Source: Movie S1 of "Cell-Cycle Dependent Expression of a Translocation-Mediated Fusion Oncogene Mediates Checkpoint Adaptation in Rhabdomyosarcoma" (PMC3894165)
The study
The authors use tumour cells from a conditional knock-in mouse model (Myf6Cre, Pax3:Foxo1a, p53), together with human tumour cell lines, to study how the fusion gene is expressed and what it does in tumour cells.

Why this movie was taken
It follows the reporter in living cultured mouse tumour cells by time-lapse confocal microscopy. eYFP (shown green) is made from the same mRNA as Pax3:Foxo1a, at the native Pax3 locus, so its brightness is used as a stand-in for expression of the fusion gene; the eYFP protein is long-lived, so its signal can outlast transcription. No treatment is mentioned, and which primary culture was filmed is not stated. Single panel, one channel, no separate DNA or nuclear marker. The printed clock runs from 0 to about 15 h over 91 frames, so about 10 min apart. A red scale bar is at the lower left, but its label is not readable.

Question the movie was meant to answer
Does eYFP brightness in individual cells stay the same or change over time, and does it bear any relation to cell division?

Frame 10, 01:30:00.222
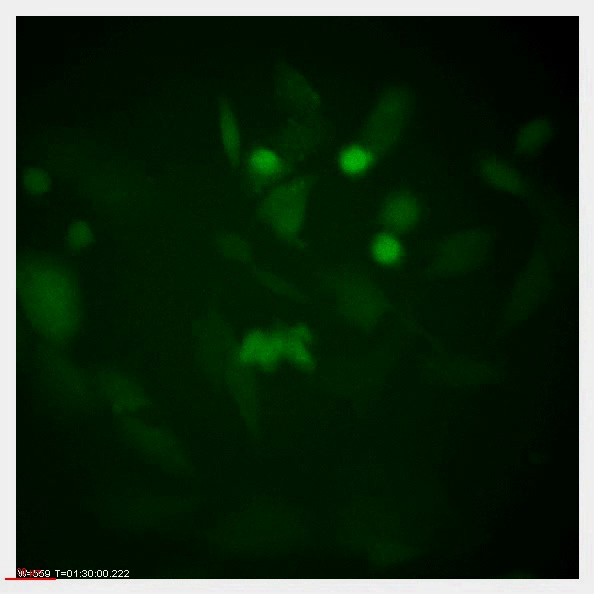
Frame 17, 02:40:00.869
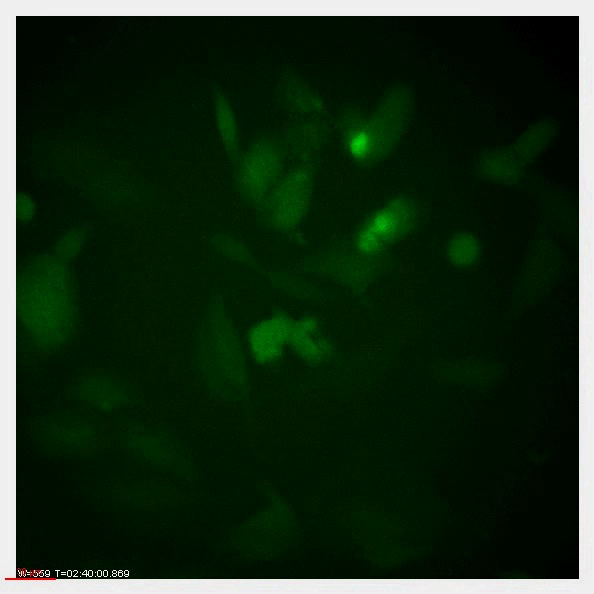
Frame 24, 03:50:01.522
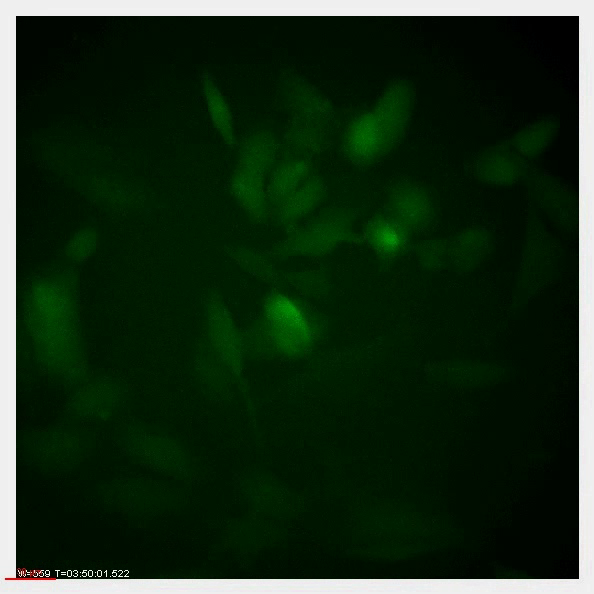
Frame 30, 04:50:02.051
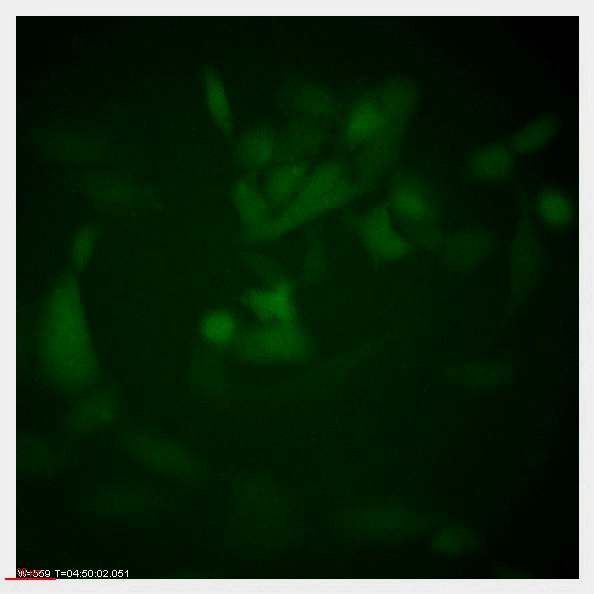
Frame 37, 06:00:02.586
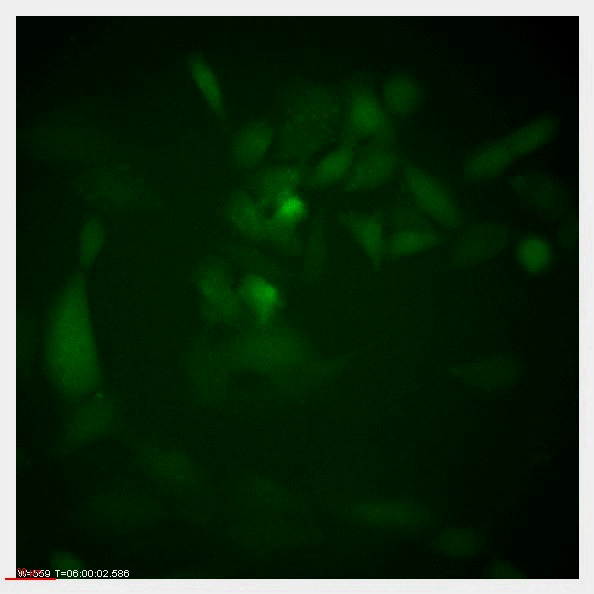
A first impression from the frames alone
The cell that stayed round for hours without dividing can be traced back to a birth near the start, and it rounded when its contact partner rounded. Seen: the two-lobed edge cell gives two bodies by about 01:00. The inner one moves to the tip of the large tapering cell by about 01:40-02:30 and stays there until about 06:00. The large cell rounds at 06:10-06:30. The small cell loses this contact in the same window, rounds, drifts for hours, briefly spreads, and settles as a spindle by about 12:20 without visible division. Established: mammalian tumour cells rarely complete a cycle in 5-6 h. Inference: the rounded cell was probably only 5-6 h old and in G1, so arrested mitosis or slippage, left open in the notes, becomes unlikely. Loss of anchorage or a contact cue from its neighbour fits better, with later recovery. It would then be a division-independent control for the effect of rounding on eYFP.

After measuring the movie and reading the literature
A non-dividing cell brightens when it rounds up
One small tumour cell rounded up as the cells on both sides of it contracted, then crawled away and flattened again without visibly dividing, and each time it was round it looked about 1.4 to 1.8 times brighter although its total fluorescence rose by no more than about a fifth.

What cannot be tested comes first: there is no DNA or cycle marker, no cut contact, no z-stack and no second movie. G1 state and cause are therefore inference, and the story is one cell in one movie.

The small rounded cell can be followed without a break. A two-lobed body is already present at frame 1; its lobes part at frames 7-8, and the inner one sits on the tip of a large cell from about frame 13 to 38. The birth itself is not filmed, the two lobes are unequal in brightness, and the cell is at least 6.3 h old when it rounds.

The rounding is real and quick. The contact is intact at 06:10 and open at 06:20. The large cell shrinks from 4515 to 2712 px over frames 38-40, the small one from 820 to 478 px over frames 38-41. The first reader missed that the flat cell on its other side is replaced by a bright stellate body at frame 38, so the large cell cannot be singled out. Nor did the small cell stay round and drift: it alternated between compact and spread, with a veil on its leading side, before becoming a spindle, and it had been round before making the contact. This fits a motile interphase cell and makes mitotic arrest unlikely. Loss of contact as trigger is about even odds. Another touching pair rounded one frame apart and one of them then divided, so synchrony alone proves nothing.

The first reader's idea of a division-independent control was then measured. In 4 of 4 round-versus-spread comparisons of this cell, mean eYFP is 1.4-1.8-fold higher when round, but total only 1.04-1.20-fold. In 3 of 3 dividing cells with clean outlines, including the one shown in Fig 1G, mean rises 2.6-2.9-fold, area falls to 0.38-0.47, and total rises 1.14-1.27-fold. So shape accounts for most of the visible jump in both. Against a full equivalence, dividing cells brighten more per rounding, their totals lie at or above the small cell's range, and two other rounding cells show total rises of 1.4-1.5-fold. A modest real increase before mitosis is not excluded, nor is slower accumulation, and the paper's sorting and mRNA evidence is untouched.

The passages and figures read do not describe this cell. Interphase rounding with recovery after lost attachment is known, as is tension across contacts. This is a new case of a known kind, useful mainly as an internal caution about brightness. A decisive test would be H2B plus FUCCI with z-stacks and a constant second fluorophore, and cutting one contact of a pair.

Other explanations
1. Spontaneous round/spread cycling of a motile cell, timing coincidental. For: round at frames 8-10, 48-59 and about 68-73 with no partner rounding. Against: stably elongated for about 24 frames, then collapsed within 10-20 min of both flank events. About 30%.
2. Shared local cause acting on all three cells (light damage, dying neighbour). For: stellate collapse at 38; large cell rounds at 39-40 and blebs and shrinks from 48. Against: small cell survives and re-spreads; no field-wide jump. About 15%.
3. Mitotic entry, arrest or slippage. For: compact bright form, no DNA marker to exclude it. Against: at least 6 h after the pair, veils and spreading between round spells, no doublet. About 5-8%.
4. Tracking error. Against: isolated single object, total conserved across detachment. Under 5%.
Neighbour synchrony is not specific: of four rounding events with close neighbours that I viewed (not a full count), two showed a partner rounding within about a frame or two and two did not. In the second synchronous pair (frames 8-10) one cell then divides, so synchrony also occurs with mitosis.
For brightness: real reporter accumulation in dividing cells remains possible, since their totals rise 1.14-1.27x and the eYFP half-life is long.

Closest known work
Nearest: PMC10165398 (opened). Interphase HeLa cells round after partial de-adhesion, superficially like mitosis, and can re-spread; its introduction says interphase rounding can follow loss of substrate and/or neighbours. Same: non-mitotic rounding with recovery, linked to lost attachment. Differs: enzymatic detachment, HeLa, no neighbour event, no reporter. What is left as new: one spontaneous example in this tumour culture, and its use as an internal check on apparent eYFP brightness.
PMC5988567 (opened): neural crest cells build tension across a contact and separate abruptly when it is ablated. Differs: rounding of the partner is not what is studied in the passages read.
PMC8321661 (abstract and matched passages only): same mouse system; YFP-low cells are 87% G0/G1 and adhere and migrate better. My search of it for time-lapse and rounding terms found no such passage.
PMC7423972 (abstract only): review of mitotic rounding mechanics.
PMC3894165 (source, opened): reports brightening with division only.

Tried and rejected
My earlier statement that the non-dividing cell brightens nearly as much as a dividing one (2.4x peak each) is withdrawn: it compared frames 38 and 56 at different positions; episode by episode the non-dividing cell brightens less. First automatic track jumped to the large cell: discarded. Box sum over the upper flat cell is contaminated by the small cell. Doublet totals in frames 1-7 merge with background. Sister matching by brightness (about 23k against 16k at frame 8) is unequal and on uneven background, so it does not support sisterhood. Rounding cells at the right edge, right middle, lower right and bottom had early masks that merged, split or spilled into neighbours: excluded from counts, including right-middle, whose total would have fallen to about 0.9x, and lower-right, about 1.2x. Frame 44 of the right-hand cell split and was dropped. Track after frame 79 not used.

